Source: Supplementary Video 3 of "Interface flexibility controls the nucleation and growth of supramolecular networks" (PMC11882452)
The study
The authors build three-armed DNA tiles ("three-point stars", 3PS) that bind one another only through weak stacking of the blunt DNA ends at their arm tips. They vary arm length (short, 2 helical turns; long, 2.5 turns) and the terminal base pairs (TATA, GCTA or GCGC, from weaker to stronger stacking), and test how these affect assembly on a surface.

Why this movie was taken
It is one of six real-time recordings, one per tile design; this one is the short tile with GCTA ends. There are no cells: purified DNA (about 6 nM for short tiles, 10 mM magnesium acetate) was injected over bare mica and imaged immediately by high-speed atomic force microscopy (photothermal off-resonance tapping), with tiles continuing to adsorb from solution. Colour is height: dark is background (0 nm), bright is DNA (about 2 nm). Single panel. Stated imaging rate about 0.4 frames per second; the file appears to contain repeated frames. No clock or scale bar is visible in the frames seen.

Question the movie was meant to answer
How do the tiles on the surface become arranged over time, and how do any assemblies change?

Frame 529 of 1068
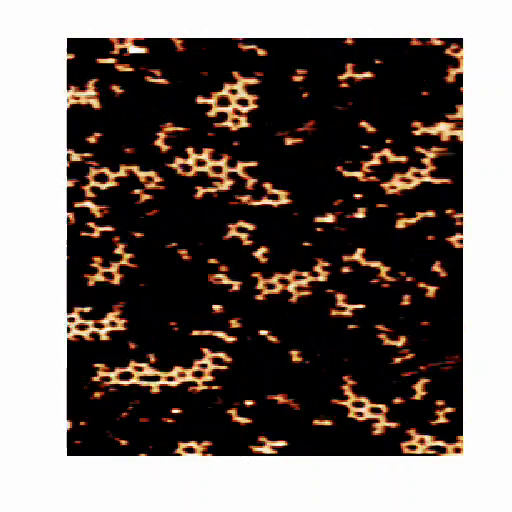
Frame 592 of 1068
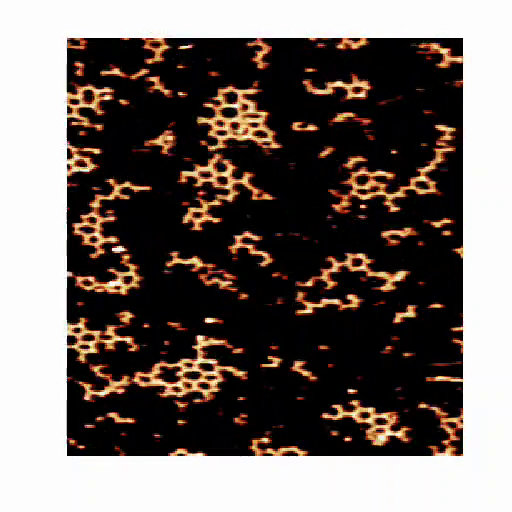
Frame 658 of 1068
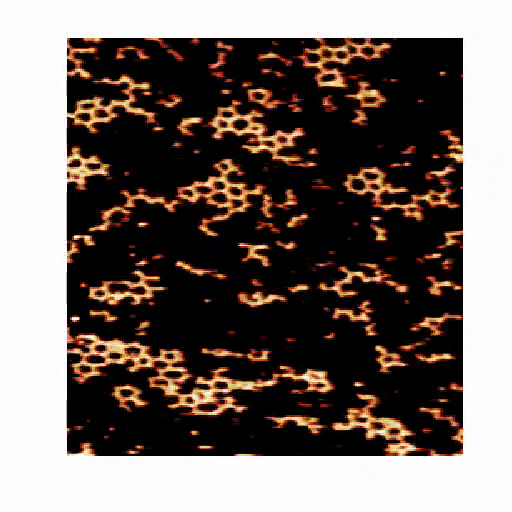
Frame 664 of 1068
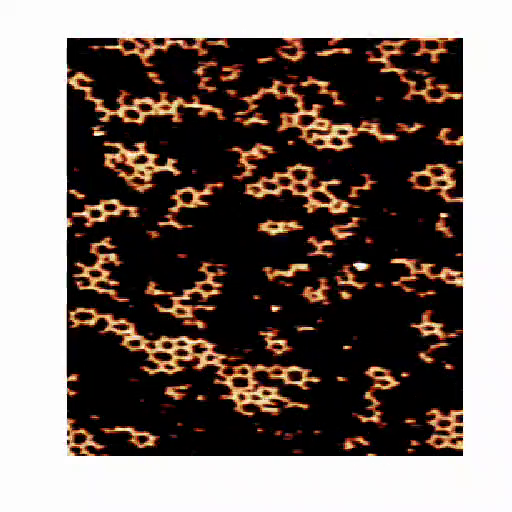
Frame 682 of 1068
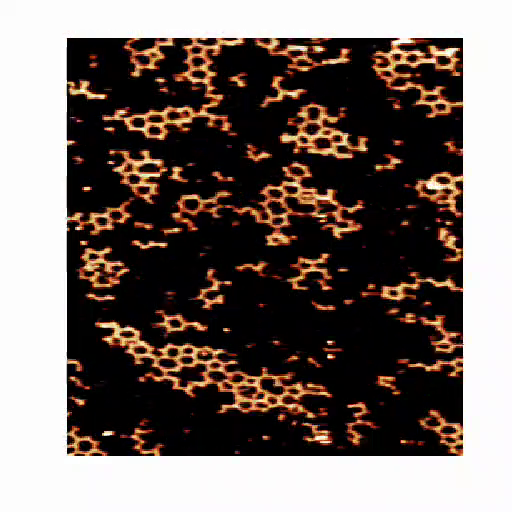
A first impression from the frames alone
Islands coarsen by repeated touch-and-release contacts that sometimes fill in with shared rings. The frames show whole islands and ring-bearing arms meeting, parting and meeting again before some contacts widen. Two islands merge by frame 592, the lower band forms after many failed bridges and briefly parts again around frame 664, and the upper and central islands stay joined from about 831. This resembles a rate-limited sealing step: first contact is easy, but survival depends on closing extra rings before the first stacks break. Growth by oligomer and island coalescence is not the simple picture of adding tiles one at a time. The broad contact with the right-edge island also parted late, so width alone may not guarantee survival.

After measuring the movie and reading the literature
DNA islands touch, part and sometimes merge
Islands of three-armed DNA tiles on mica often touch through an arm or two and come apart again, while islands already sharing a ring rarely separate, about as expected if several weak bonds must break together.

First, what failed. The sealing idea needs newly met islands followed until a shared ring closes, with survival jumping afterwards. Only 5 of 48 first contacts in this movie ever shared a detected wall, too few to judge; in short GCGC, 7 of 10 that did still split. A force series, needed to rule out the tip, does not exist.

What is seen: islands of short GCTA tiles do meet, part and meet again. With field jumps allowed for, the upper and central islands had eight joined spells between 559 and 607, touched at 629-631, then stayed apart until 685. Later they flickered at 819-829 and held at every step from 831 to 953. The 831 date is right; a lasting upper/central merger by 592 is not. The parting near 664 starts at a field jump. The late right-edge split has a bright blob at the gap and was not a detected shared-wall contact.

The broader test came out for the observation. Arms-only contacts split and stayed apart for two steps in 31 of 674 cases; with one shared wall 3 of 594, two walls 1 of 699, three or more 0 of 2,042. The difference survives size matching, splitting by scan direction and block resampling. Short GCGC (40/818 vs 1/1007) and short TATA (13/149 vs 0/68) agree. Long GCTA is too sparse. I claim this for three short-tile movies only. Most shared-wall cases are cuts within one island, not islands that met.

The cause is untested. Several weak stacks having to break together is the plainest account. Extra cooperation finds no support: two bridges split in 5 of 138 steps where independent breaking predicts 1.7 (P=0.03), so simple independence is itself imperfect. Half of the arms-only one-step splits heal at once, so dropout inflates rates. Slow-axis contacts part more in main and GCGC but not TATA, a scan-related bias. Docking did not prove dominant: 946 rings gained, 922 lost.

The source paper draws coalescence for short tiles (Fig. 3d), reports making and breaking of polygons, and its short GCTA examples show separate pieces becoming connected (SI Figs. 14-16). It does not count contact fates. The nearest paper opened, PMC4560778, already filmed stacked origami lattices fusing after repeated association and dissociation at the gap. What remains new is a modest survival count: a new case of a known kind.

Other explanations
(1) A distinct rate-limited sealing step (first reader). The test it needs, newly met islands followed to first ring closure, came out weak: 5 of 48 first contacts shared a wall in main (1 split), but 7 of 10 still split in short GCGC. The landmark comparison had one sealed contact by step 2 against 20 unsealed (13 split in the next 10 steps), so it decides nothing. Comparing 'ever' with 'never' shared is also biased, since only long-lived contacts have time to share. About 8%.

(2) Imaging dropout. For: 30 of 61 arms-only splits heal in one step. Arms-only contacts along the slow axis part more often than along the fast axis in main (42/306 vs 19/368) and GCGC (34/303 vs 31/515); not in TATA (9/60 vs 17/89). Against: the dependence stays when only two-step splits count. It inflates rates by up to about half.

(3) Tip effects. Main and GCGC splits are not concentrated along the fast axis, against dragging in that direction; TATA leans that way. No force series exists, so tip-assisted breaking is untested. About 15% as a major contributor.

(4) Definition effect. Most shared-wall 'contacts' are cuts through one existing island, not two islands that met, and older interior bonds may differ. Not excluded; the few followed contacts cannot settle it.

(5) Field jumps mistaken for parting: affects the 659-664 event only.

(6) Single-tile growth dominates. Not settled: docking and undocking nearly cancel (946 vs 922) and new-ring counts are mostly detector turnover.

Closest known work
Nearest: PMC4560778 (opened), blunt-end-stacked cross-shaped DNA origami on a lipid bilayer, HS-AFM. Three lattices fuse; monomers and small oligomers repeatedly associate and dissociate at the gaps before the boundary closes. Same: stacking only, fusion of islands, reversible bridging. Differs: four-way origami on lipid, bridging by units in the gap rather than whole-island touch-and-release.
What is left as new: the count of contact survival against shared ring walls in a three-armed tile lattice.
PMC9268156 (opened): review of that work; monomers and multimers repeatedly associate and dissociate.
PMC10024684 (opened): colloidal trivalent honeycomb grains approach, stitch and merge; no touch-and-release rates in the passages read.
PMC12058615 (opened): hexagonal origami lattices on mica; passages concern grain boundaries.
Abstracts only, not opened: PMC9853508, PMC7042275 and PMC5788991.

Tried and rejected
Two threshold ring detectors missed many rings and were replaced; the replacement still misses large or irregular rings. First drift estimate spoiled by the white margin, redone. Even/odd test for repeated frames was inconclusive, so no times in seconds. Ring survival against neighbour count (51% to 92%) not used: well-resolved interior rings are easier to detect. The first-contact results for other movies, cut off in a check, were rerun in a check and did not favour sealing in GCGC. My earlier draft called the two-bridge result consistent with independent bonds; it is above that prediction (P=0.03).

